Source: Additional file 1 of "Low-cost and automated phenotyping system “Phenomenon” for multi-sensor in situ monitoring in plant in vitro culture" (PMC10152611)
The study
The authors build a low-cost xyz-scanning robot carrying several sensors (RGB camera, laser distance sensor, micro spectrometer, thermal camera) that records plant tissue cultures repeatedly through closed vessels, and test how well it measures growth.

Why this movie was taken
It is an example of RGB time-lapse monitoring. One vessel holds four leaf pieces cut from in vitro grown Nicotiana tabacum 'Samsun', on MS medium with 3% sucrose, 4.44 µM of the cytokinin 6-benzylaminopurine and titanium dioxide (whitens the medium), sealed with clear PVC foil, at 25 °C with 16 h light per day. Top-down view, single panel. There is no fluorescent marker; colours are those of the camera image after automatic brightness and contrast adjustment. A trained pixel classifier kept pixels it called plant and turned the rest black, so outlines are those of the computed mask. One image every 4 h, day and night; printed clock 0 to 772 h (about 32 days). Scale bar 10 mm.

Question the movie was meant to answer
How do the leaf explants change in area, form and appearance during culture, and can automated imaging and segmentation follow them?

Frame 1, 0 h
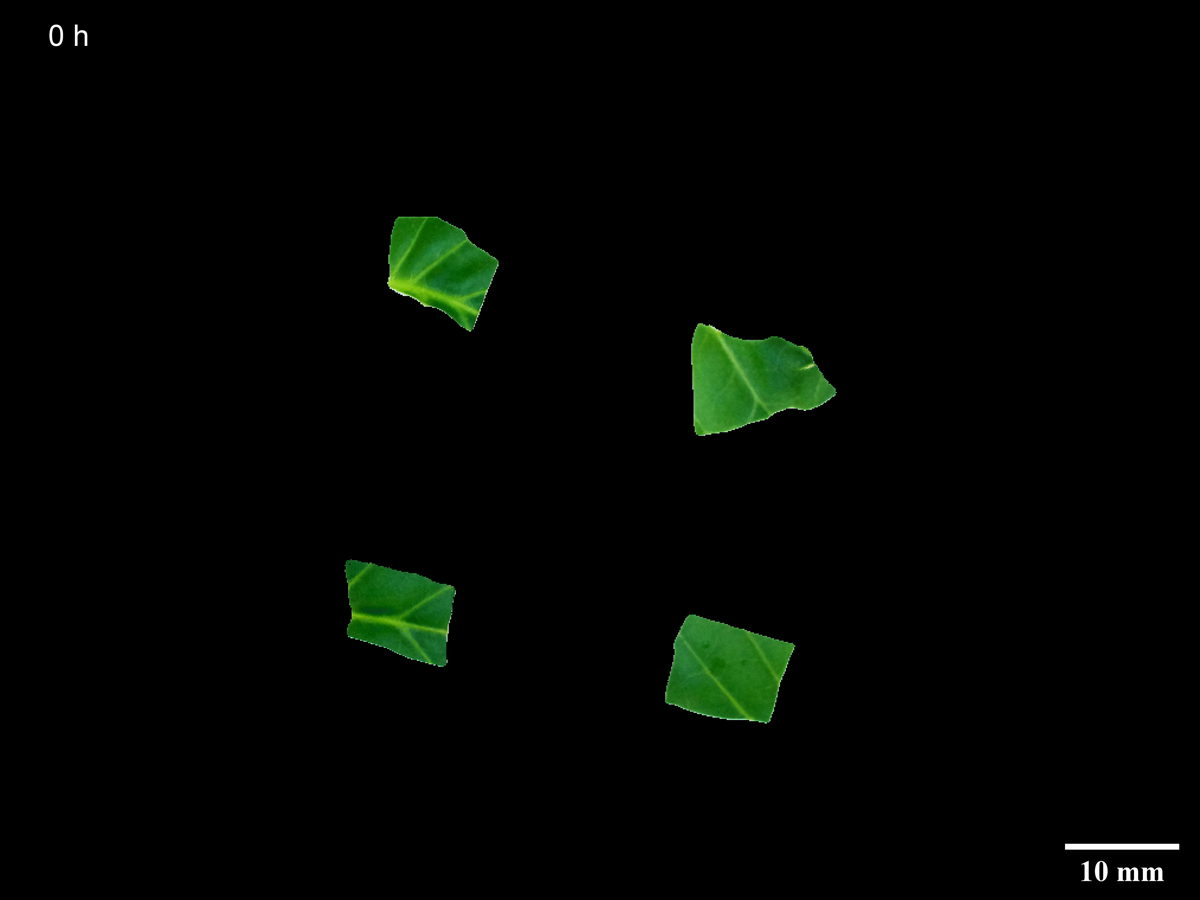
Each explant is a piece of differentiated tobacco leaf: epidermis over chlorophyll-rich mesophyll, threaded by veins and now cut off from the plant's supply of water, sugar and hormones. The medium takes over part of that role. Sucrose feeds carbon to tissue whose photosynthesis is probably limited in a sealed vessel, and 6-benzylaminopurine supplies a strong cytokinin signal. No auxin is listed, so any auxin would have to come from the leaf itself.

In other tobacco leaf cultures, a high cytokinin-to-auxin ratio first supports expansion of the blade. Cells near wounds and veins then re-enter division and form shoot meristems, with or without some callus. The experiment asks whether repeated imaging can follow such growth and regeneration as changes in area, form and appearance.

At 0 h the tissue still looks like freshly cut leaf. The four pieces, roughly 9–12 mm across, are fairly flat with sharp cut corners, and their mesophyll is well pigmented, with no browning, callus or shoots. Paler veins, poorer in chloroplasts, cross every piece; the two left explants carry the thickest, perhaps including midrib. These differences in vein content could later influence where each piece regenerates. Small dark patches on the lower-right piece may be bruised or water-soaked tissue.

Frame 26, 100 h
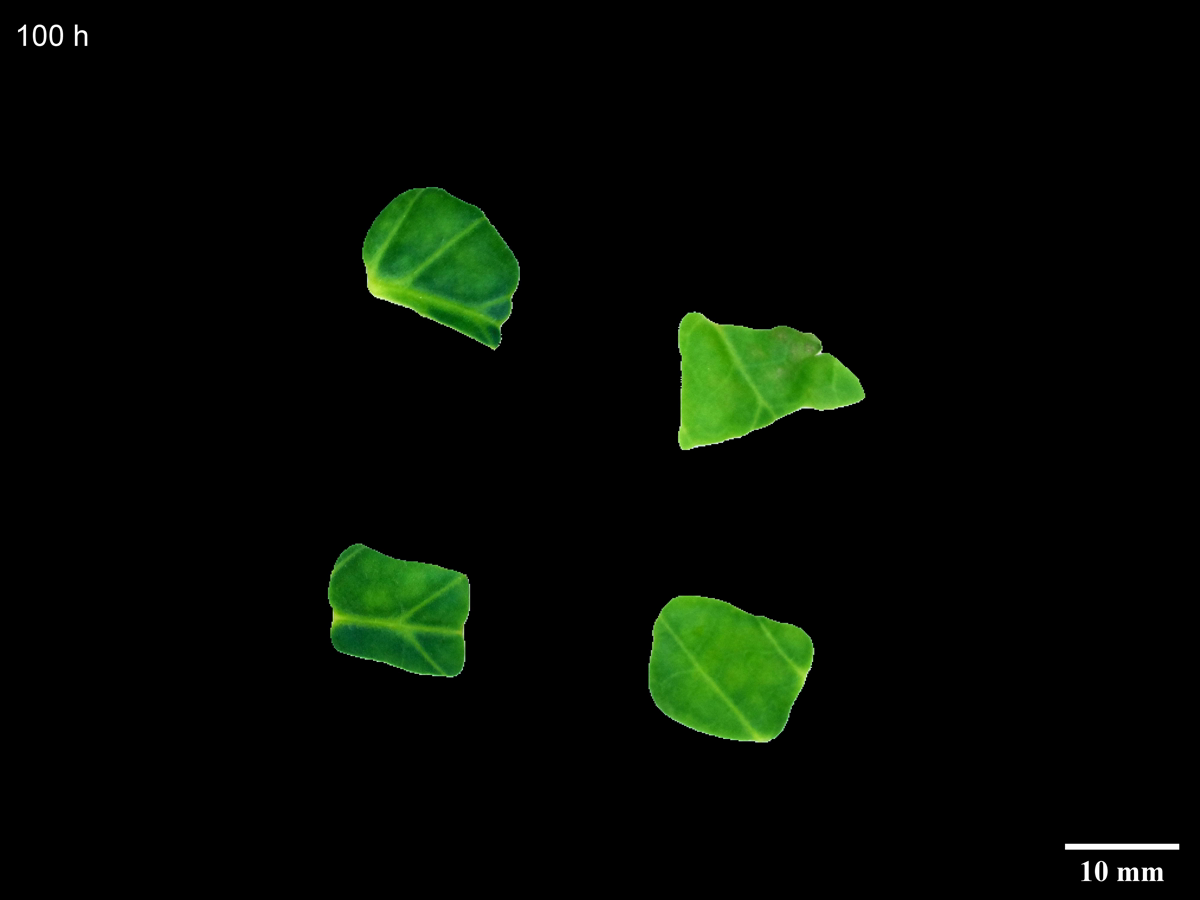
The leaf blade is expanding before any organ forms. By 100 h each piece covers about 1.5 to 2 times its starting area, most in the upper-left explant (2.0-fold) and least in the upper-right (1.5-fold). Growth is fastest over the first 60 h or so and then slows, earliest in the lower-left piece. Growth this early and widespread is probably mainly turgor-driven enlargement of existing mesophyll and epidermal cells, with cytokinin promoting it and sucrose supplying carbon and osmotic solute. Some cell division may contribute but cannot be resolved here.

Expansion is uneven within the tissue. The blade between veins bulges and rounds the cut corners, already by 16 h in the lower-right piece, while margins stay pinched where some veins end, suggesting that stiffer vascular tissue stretches less. By 100 h faint paler patches lie between the veins of the lower-left blade.

The dark patches on the lower-right piece fade over the first two days, which favours water-soaking over lasting bruising. Beside the torn notch of the upper-right piece, a dull, brownish area develops from about 48–68 h, probably local wound-related cell death. No callus or shoots are visible yet.

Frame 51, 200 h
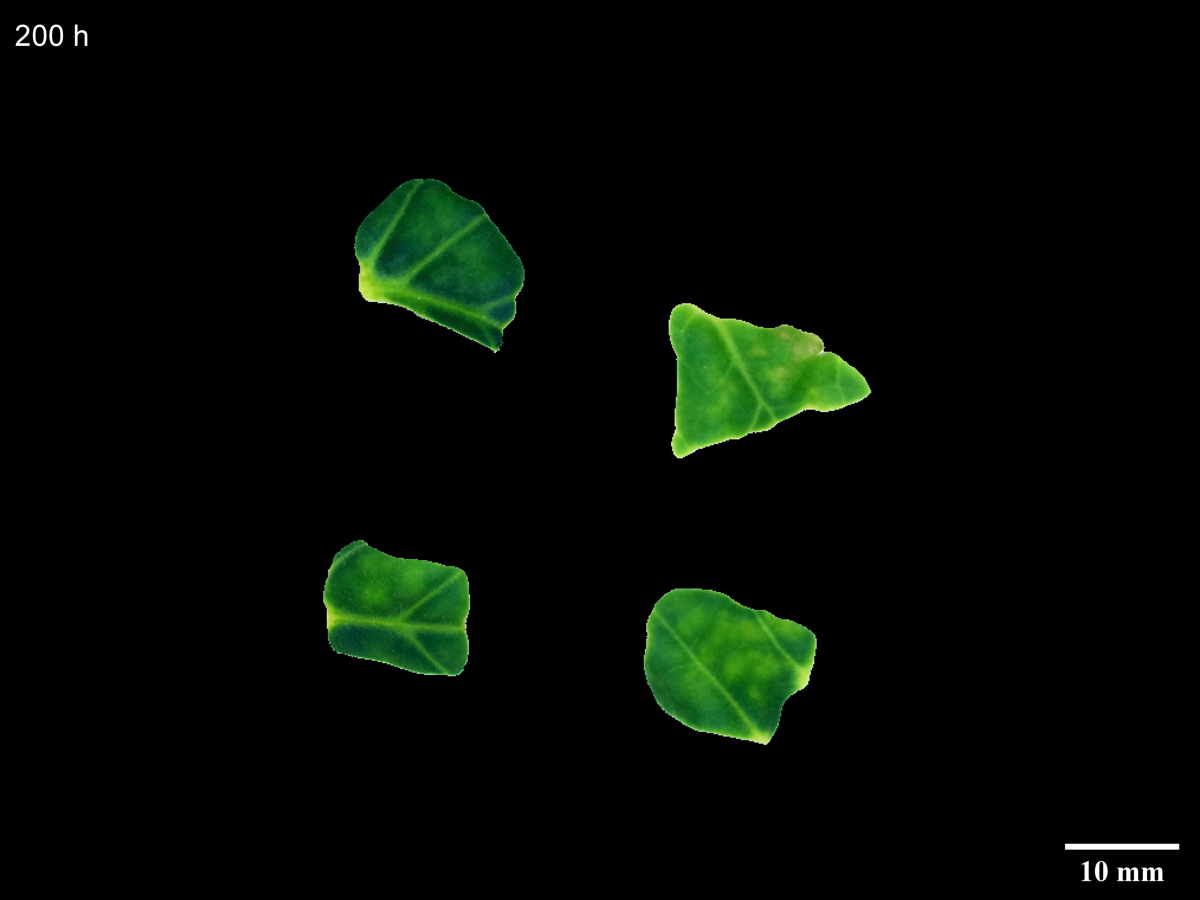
Blade expansion is giving way to localized growth at the cut vein ends. Projected area rises only about 13% in the two upper explants and 5–6% in the two lower ones over these 100 h, mostly before about 150 h, so mesophyll and epidermal cells are probably nearing the limit of their enlargement.

Meanwhile, tissue at several vein ends becomes paler and projects outward, clearest at the thick vein base of the upper-left explant and the right-hand vein end of the lower-right one. Early callus is the likeliest reading: vascular-associated cells may be dividing where wounding, cytokinin and the leaf's own auxin coincide. This shows that vein ends need not remain the growth-restricted points described earlier. The margin beside the lower-right vein end becomes concave, through uneven growth or downward curling, which a top view cannot separate.

Pale mottling between veins sharpens in the lower-left piece by about 116–132 h, appears in the lower-right from about 132 h and spreads in the upper-right; it may reflect uneven chlorophyll or blade buckling. The dull wound area spreads little. No shoots are recognizable.

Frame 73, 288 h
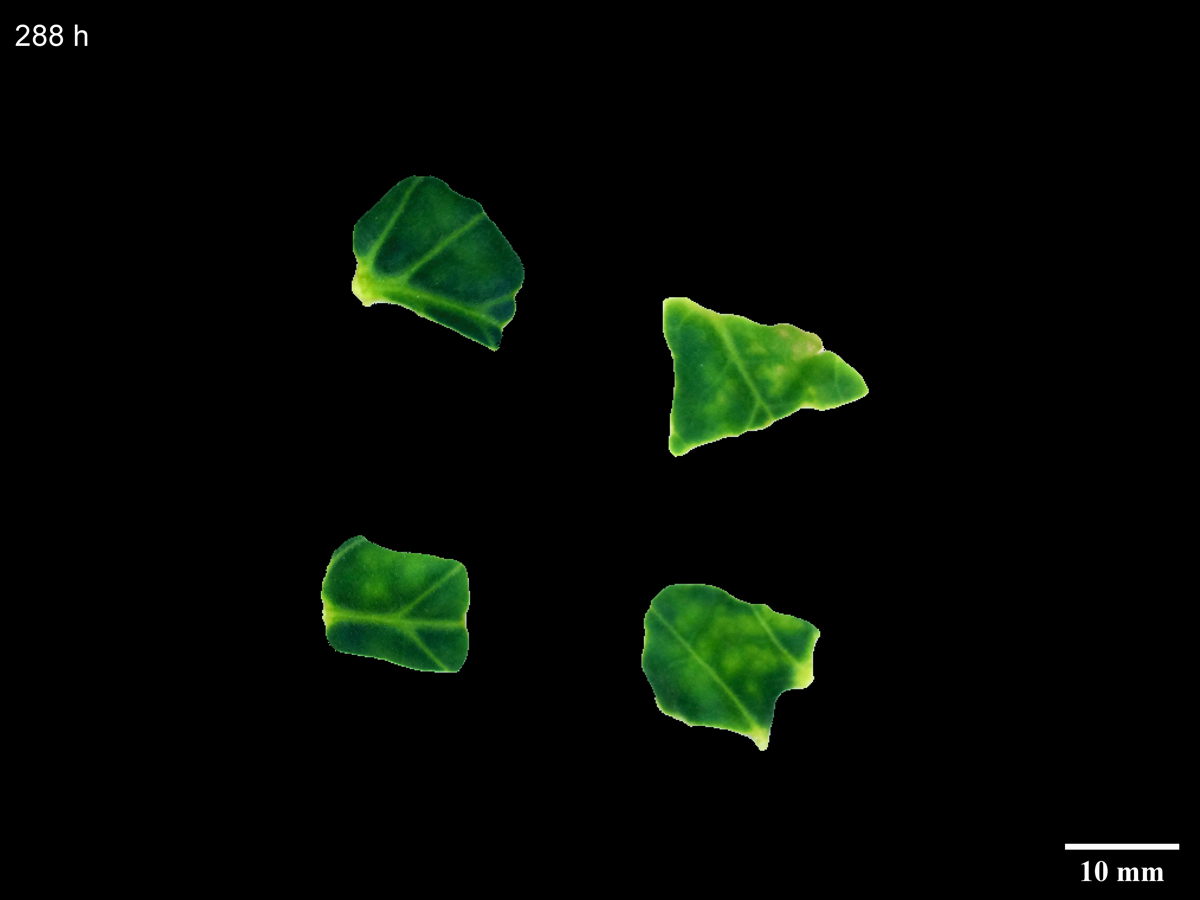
Growth is now concentrated in the pale wound tissue, while the blades have almost stopped expanding. The callus-like tissue at the upper-left explant's vein base thickens into a blunt knob, and both vein ends of the lower-right piece project further. Slow, steady outgrowth over more than three days fits continued cell division better than swelling, and the pallor suggests cells with few developed chloroplasts.

The upper-right piece now joins in: its far upper corner broadens and pales, mainly from about 244 h. Competence to proliferate is therefore not confined to the thickest veins, although minor veins probably reach that corner. The lower-left piece changes least, despite its prominent vein.

In the lower-right piece, the notch between the vein ends deepens and the lower margin turns angular. Growing ends beside a static blade, or margin curling, could explain this. Old mesophyll stays green, and the brownish wound area hardly spreads, so the explants remain viable. No shoots are recognizable.

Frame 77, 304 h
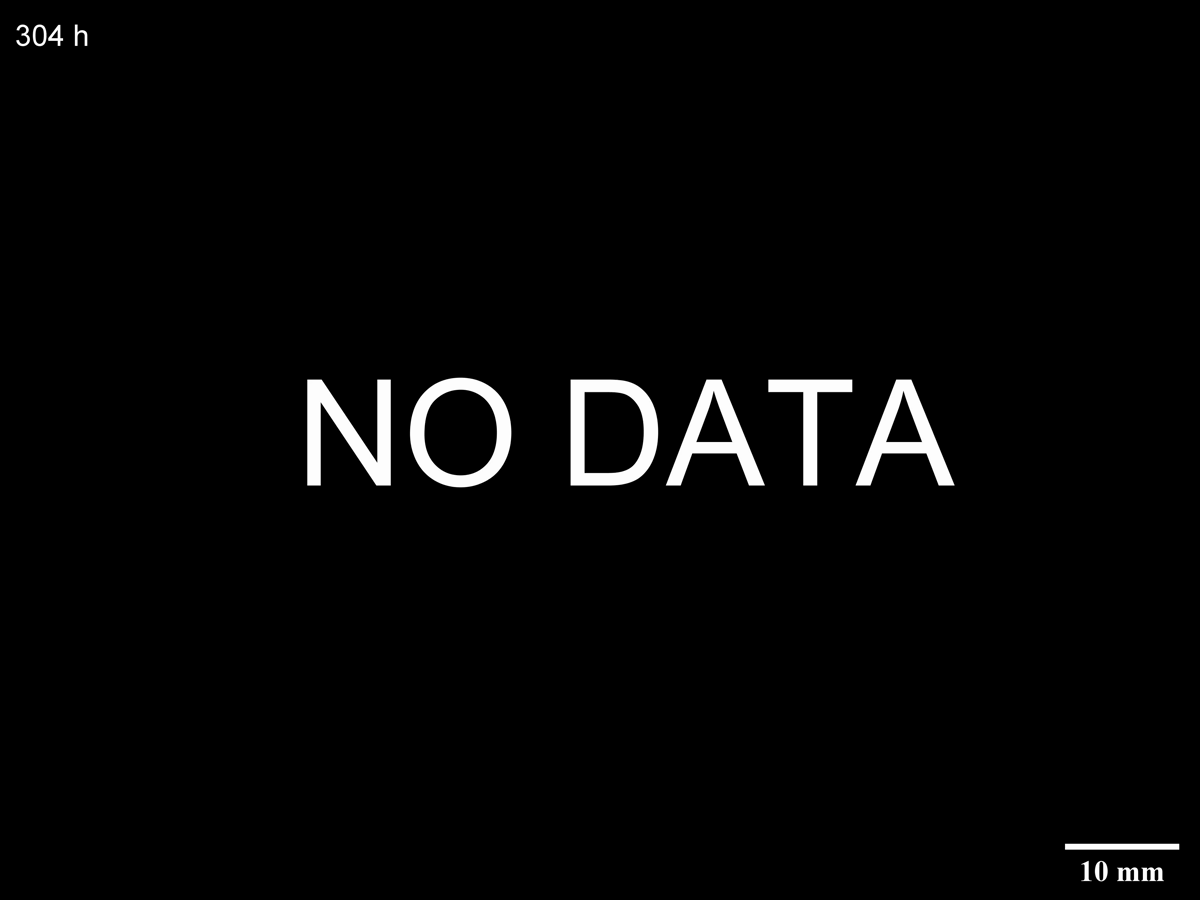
The explants hold steady up to the last image at 300 h. Blade outlines, pale wound tissue and the brownish area keep their form within the small variation between neighbouring images. This does not mean that cell division has stopped. The callus-like outgrowths took days to become obvious, and cultured plant cells commonly need about a day or more per division cycle, so 12 h would probably add too little tissue to resolve from above. The persistently green mesophyll likewise gives no sign of sudden stress or decline.

At 304 h the recording is missing, so the blank frame reports nothing about the tissue and is not a loss of plant area. Growth probably continues unseen. Any difference when imaging resumes will have to be read as change accumulated across the gap, with its onset and rate unknown. No shoots are recognizable up to 300 h.

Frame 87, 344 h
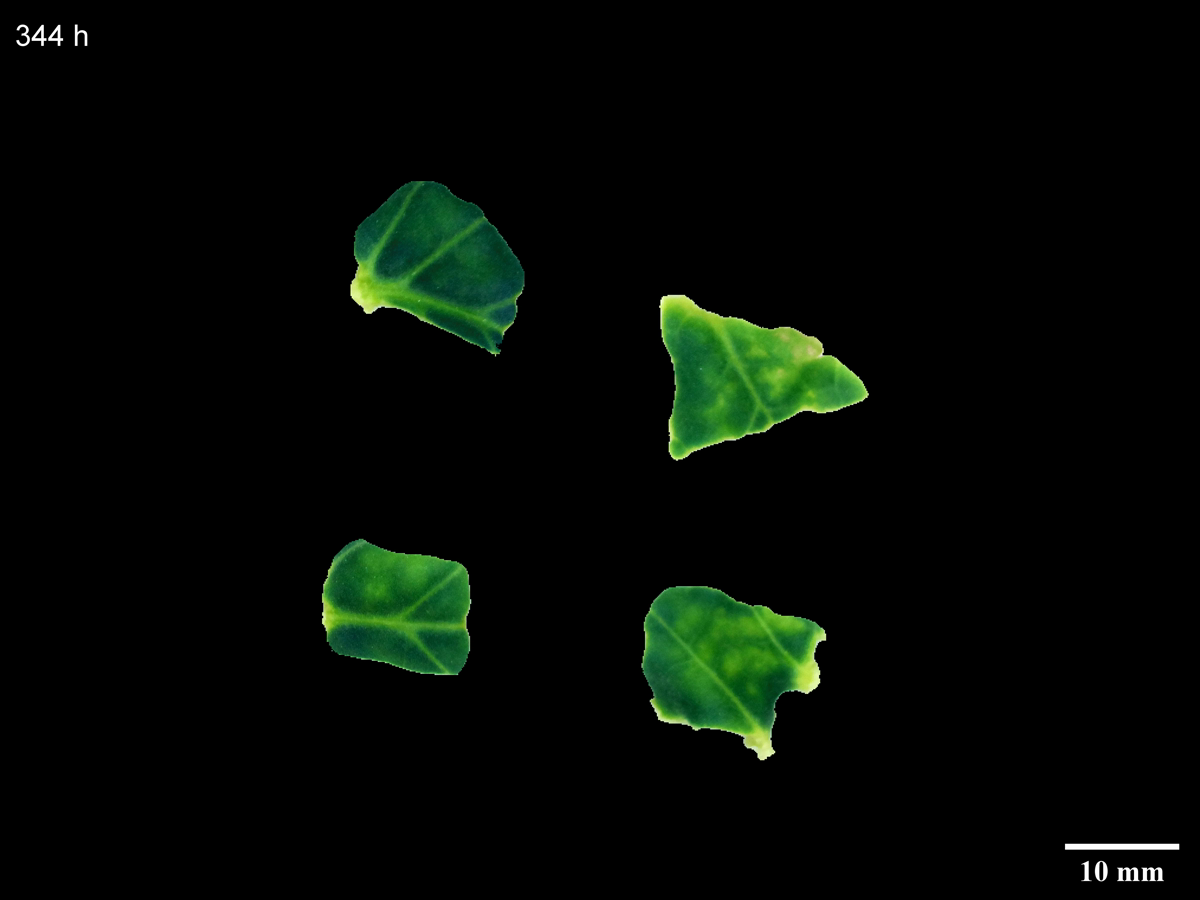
The explants come through the recording gap, which runs from 304 to 340 h, alive and still growing mainly as callus-like tissue at their cut edges. By 344 h the old mesophyll remains well pigmented and the blades keep their established forms, so there is no sign of a collapse or a new burst of expansion in the unseen hours. The lower-right piece gains most, about 3–4% in projected area, while the others change by about 2% or less.

Pale tissue forms a blunt knob at the upper-left vein base and irregular, lobed ends on both lower-right veins. Their uneven surfaces suit callus, where groups of cells divide without a common growth axis. On the lower-right piece it has also spread to corners beyond these two vein ends: a ragged rim now borders the lower left corner and a small hook projects from the upper right one. Pale tissue also lines parts of the upper-right margin and its corners, while the lower-left piece has only a narrow pale rim at its main vein end. The response therefore still differs strongly between pieces, perhaps through local auxin supply or wound contact with the medium.

Interveinal mottling persists without spreading much. Shoot meristems could be forming inside the callus, but no shoot or leaf primordium is recognizable.

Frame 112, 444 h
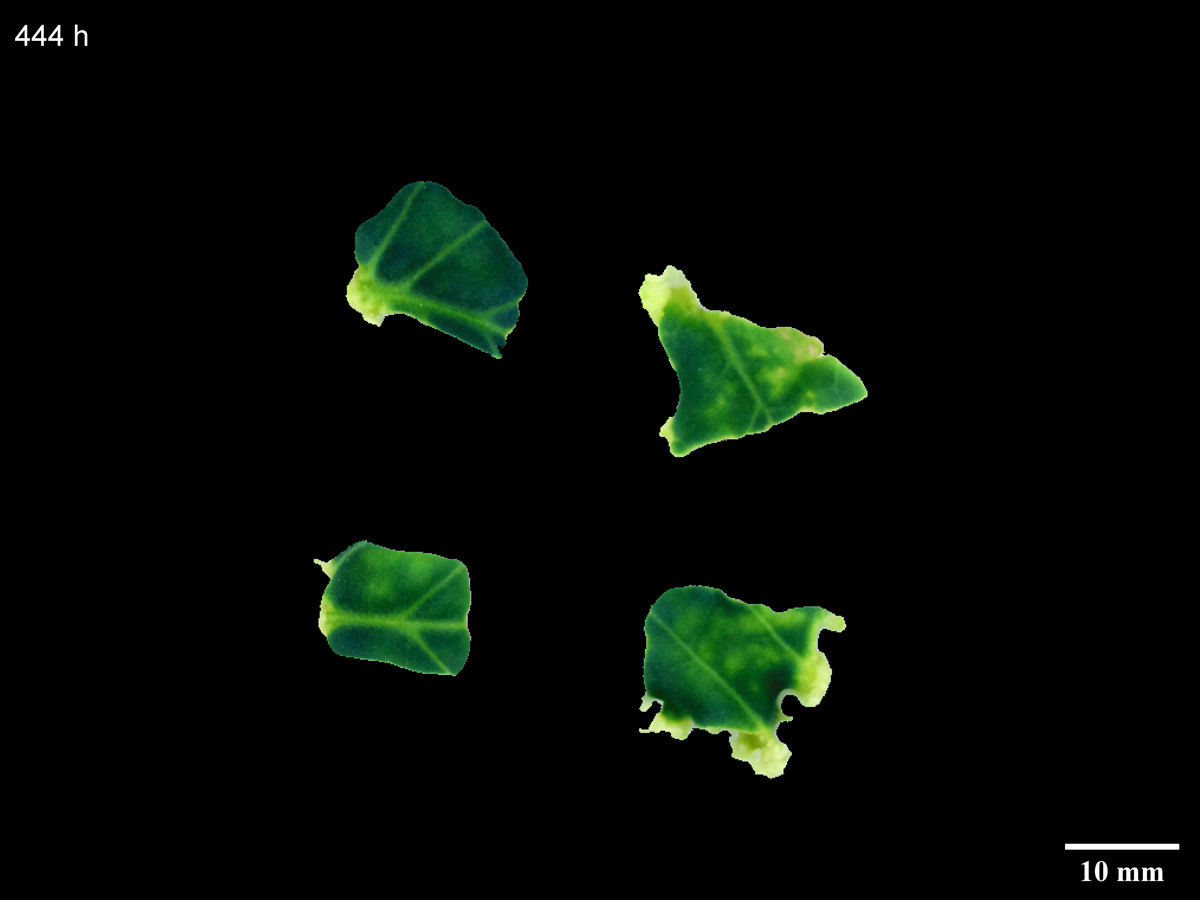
Callus growth speeds up and spreads along the cut edges while the old blades stay nearly unchanged. In the upper-right explant, the far upper corner keeps a flat, pale end until about 376 h, then a lumpy pale mass appears beyond it and reaches about 4–5 mm by 444 h. Its ragged first outline suggests that the mask had been leaving out very pale tissue, so growth probably began earlier and less abruptly. A smaller bump appears at its lower corner from about 410–420 h. Because the masses add new tissue beyond the blade, cell division followed by enlargement is the likeliest cause. Their pallor suggests that this growth depends mainly on sucrose from the medium.

The lower-right explant responds most broadly: its lower vein end roughly doubles in width, and pale tissue pushes from the adjoining corners and lower margin, partly enclosing the notch. The upper-left knob enlarges only modestly. In the lower-left piece, the pale callus at the main vein end widens slowly, and from about 408–424 h a pointed outgrowth emerges near one corner, at the cut end of a lateral vein. A minor vein end can therefore respond late but vigorously.

Thin tips could be callus or early organs. No definite shoot is recognizable.

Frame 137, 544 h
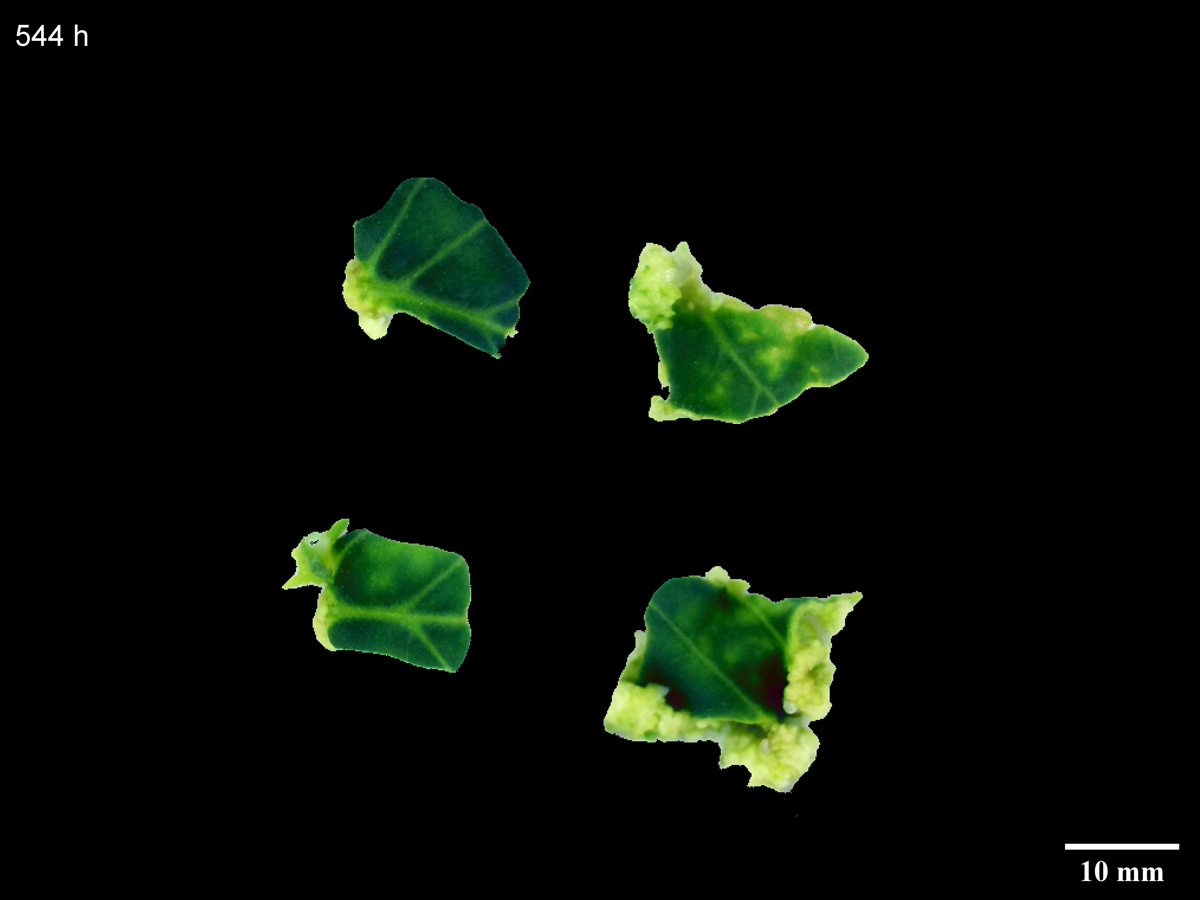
Callus is becoming the main growing tissue, and the first plausible organs appear. In the lower-right explant, neighbouring masses widen and merge: the lower left corner fills by about 476 h, the notch between the vein ends is largely covered by 544 h, and a new bump emerges on the upper margin. Its projected area grows by about 40% in these 100 h. Proliferation is thus spreading between the initial wound sites, probably by continued division.

The lower-left piece's late outgrowth already has a greener, rounded tip at about 470–485 h and expands into a pointed, lobed structure about 9 mm from tip to tip by 544 h. Its form suggests young leaves or shoots, perhaps cytokinin-induced, but a top view cannot prove a shoot axis. The main vein end of the same piece, only a few millimetres away, thickens as pale callus without lobes. Green flecks in the upper-right callus may mark chloroplast development.

The upper-right blade appears shorter after about 512 h as the margin beside its lower corner flattens and shifts inward, more likely tilting or curling than tissue loss. Dark areas beside the lower-right callus deepen from about 496 h; shadow, waterlogging or browning could cause them. The upper-left knob still grows slowly.

